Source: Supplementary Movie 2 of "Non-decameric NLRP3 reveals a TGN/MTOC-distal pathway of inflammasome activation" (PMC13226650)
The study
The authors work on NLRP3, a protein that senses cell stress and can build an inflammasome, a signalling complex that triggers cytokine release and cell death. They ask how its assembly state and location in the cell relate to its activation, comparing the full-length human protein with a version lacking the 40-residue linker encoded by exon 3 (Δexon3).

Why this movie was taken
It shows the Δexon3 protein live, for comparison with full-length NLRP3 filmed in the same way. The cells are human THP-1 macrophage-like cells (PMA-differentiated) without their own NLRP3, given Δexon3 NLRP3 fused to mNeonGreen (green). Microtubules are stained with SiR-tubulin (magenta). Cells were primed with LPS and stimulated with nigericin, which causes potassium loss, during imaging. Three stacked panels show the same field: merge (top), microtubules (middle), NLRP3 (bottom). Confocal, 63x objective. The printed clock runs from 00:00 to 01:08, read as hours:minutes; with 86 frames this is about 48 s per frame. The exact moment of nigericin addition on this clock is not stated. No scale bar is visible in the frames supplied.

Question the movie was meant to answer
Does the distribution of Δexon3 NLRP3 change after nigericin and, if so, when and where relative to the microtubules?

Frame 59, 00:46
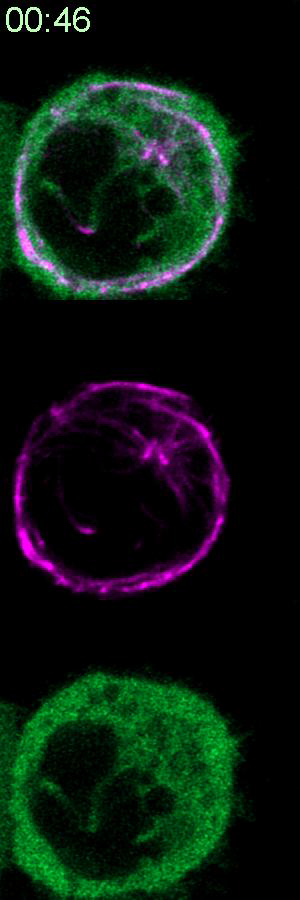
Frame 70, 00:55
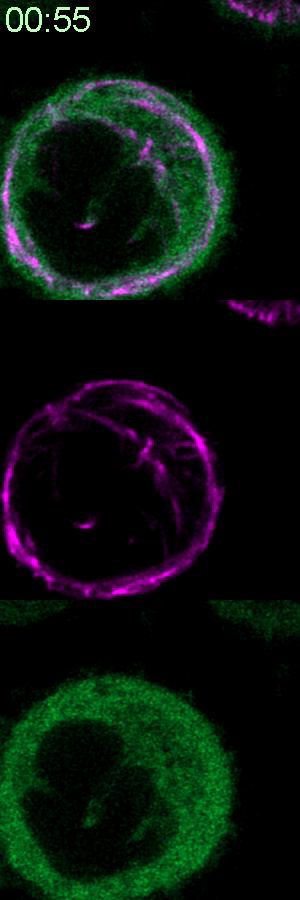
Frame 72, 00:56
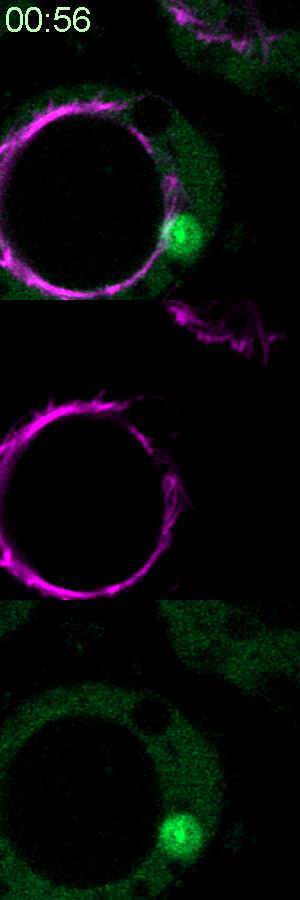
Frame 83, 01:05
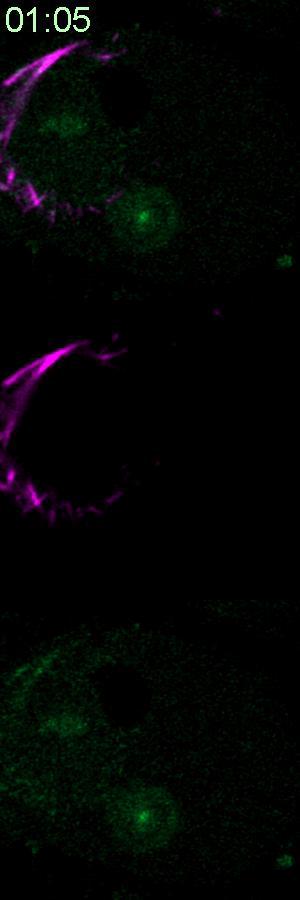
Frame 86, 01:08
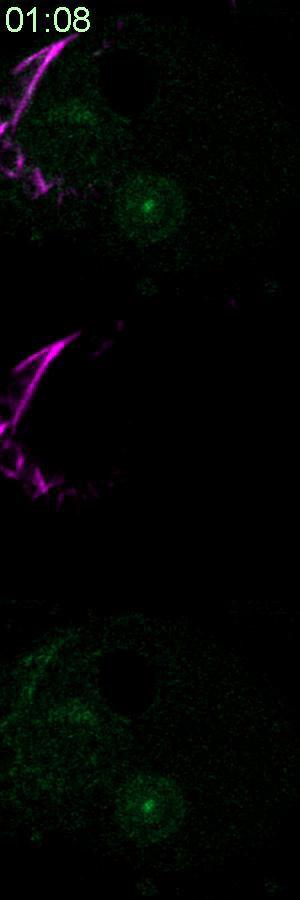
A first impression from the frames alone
The nucleus rounds and the cytoplasm dims before the speck has grown. Seen: clefts are distinct in frame 69 and shortened in frame 70. By frame 71 the nucleus is one smooth round body filling the microtubule ring, and cytoplasmic mNeonGreen is clearly dimmer, yet the NLRP3 spot is still small and faint. The large bright speck follows in frames 72-73. Known: in the standard sequence, the speck activates caspase-1, which opens gasdermin pores, and swelling comes last. Inference: nuclear swelling and loss or dilution of soluble protein may start before assembly is visible. They could reflect ion flux, early permeabilisation, quenching by a pH change, or an out-of-plane speck that already holds the missing protein. If real, swelling or crowding changes could help trigger nucleation instead of only following it.

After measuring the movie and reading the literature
Nucleus rounds, cytoplasm dims before speck looks big
In one of six cells measured, the nucleus clearly began to round and diffuse NLRP3 to fall one frame (48 s) before a speck was seen in the imaged slice, but a speck outside that slice was not ruled out and in two other cells the speck came first.

What cannot be decided comes first: these appear to be single optical sections, with no volume or membrane dye, so neither an out-of-plane speck nor the cause of the swelling can be tested.

Within the plane the observation is real. Until frame 69 the nucleus is deeply cleft and diffuse NLRP3 falls slowly. At frame 70 the nuclear outline fills out (solidity 0.88 to 0.93) and cytoplasmic signal drops 14%. At frame 71 the dark nuclear area is 34% larger than at frame 69 and cytoplasm is down 38%. A neighbour dips about 9% at frame 70 and then holds, so the small first drop may be partly shared but the large fall is not. A blob filter that finds the later speck finds nothing at frame 70, a weak spot at 71 and the bright speck at 72-73.

Does this order hold elsewhere? Counting six cells with the main one, the full order is clear in 1 and weak in 1 (movie 3, with hazy foci and a likely plane shift). It is reversed in 2: movie 1 and movie 4's middle cell. The other 2 or 3 readings are same-frame or ambiguous. Against my reading, cytoplasm alone dips by at least 8% one frame before the visible speck in 4 of 6 cells, although drift and cropping make those values uncertain and a second measurement of the neighbour shows no clean trend. Only the neighbour shares the exon 3 deletion, so I make no claim about that genotype.

Movie 4 shows how the order could mislead. A saturated speck sits beside a lobed nucleus. One frame later the nucleus is round, cytoplasm has halved, and apparently the same speck reads about a quarter of its former peak before brightening again. Frame 71's weak spot has a central contrast like the finished speck in frames 75-76. The best reading, at about 70%, is ordinary pyroptosis with assembly, swelling, nuclear rounding and protein loss compressed into one or two frames. Frame 70, with no spot and a steady microtubule pattern, is the main evidence against it.

Nuclear rounding and swelling are already described in dying macrophages (the nearest paper opened), and swelling upstream of NLRP3 is in print for hypotonic shock, but its channel is dispensable for nigericin. The source paper shows this cell before and after (Fig. 4B); the passages I read do not discuss the order, and supplementary figure images were not opened. What remains new is a one-frame lead in one cell. Fast z-stacks with a volume dye would settle it.

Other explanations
A. Swelling or ion/water flux begins before speck nucleation and may favour it (about 12%). For: frame 70 in the main cell; dimming of 8% or more one frame early in 4 of 6 cells. Against: speck first in 2 of 6; movie 3's change at frame 64 comes with a sudden change in microtubule pattern. Cause is untested: no volume, ion or permeability reading.
B. Early membrane leak independent of the speck (about 8%). For: early dimming and later fall to about 18% of the starting level. Against: the nucleus stays dark until about frame 73-74, though that concerns the nuclear envelope, not the plasma membrane. No SYTOX channel in the movie.
C. Recruitment into the speck contributes to dimming but cannot explain nuclear rounding. Its share is untestable: saturation and one plane.
D. pH or chloride effect on mNeonGreen (about 3%). Against: late, sudden and cell by cell. Not tested.
E. A height change of this one cell, with ordinary bleaching (about 7%). For: it would alter both nuclear outline and brightness, and the neighbour also dips about 9% at frame 70. Against: the microtubule pattern is steady at frame 70, and the neighbour does not follow the large fall at 71-73.

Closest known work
Nearest, opened: PMC6294780 (passages). Live mouse macrophages, NLRP1b/NLRC4: nuclei round concurrently with membrane failure; cell volume rises up to 50% starting about 13 min before rupture. Same: nuclear rounding and swelling in pyroptosis. Differs: other inflammasomes, no speck timing in passages read, and nuclei condense, whereas here the dark nuclear area enlarges. Left as new: only the one-frame in-plane order against an NLRP3 speck, and that enlargement, in one cell.
PMC5682879 (passages opened): swelling coincides with gasdermin permeability; cytosolic fluorophore lost 4-5 min later.
PMC7679132 (passages opened): hypotonic swelling activates NLRP3 through LRRC8A, which is dispensable for nigericin. The idea of volume change upstream of NLRP3 is therefore in print.
PMC11310477 (passages opened): nigericin in THP-1, centrosome loss mainly in speck-positive cells.
PMC13139490 (search result only): live ASC-GFP speck lifetimes; not opened.

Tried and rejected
Circle fit for cell volume: edge points latched on to the nucleus and the cell is cropped. Automatic nuclear solidity in other movies: worked only for movie 4 middle, frames 37-40 (0.79 to 0.845, so some filling out already at the speck frame); elsewhere nuclear order was read by eye. Integrated speck excess with a moving maximum: gives 35-121 thousand units without a speck. Fixed-corner neighbour intensity: confounded by drift, replaced by masked medians. First spot/cytoplasm box for movie 4: picked the wrong object and was redone. Mass budget for NLRP3: impossible with saturation and one plane.

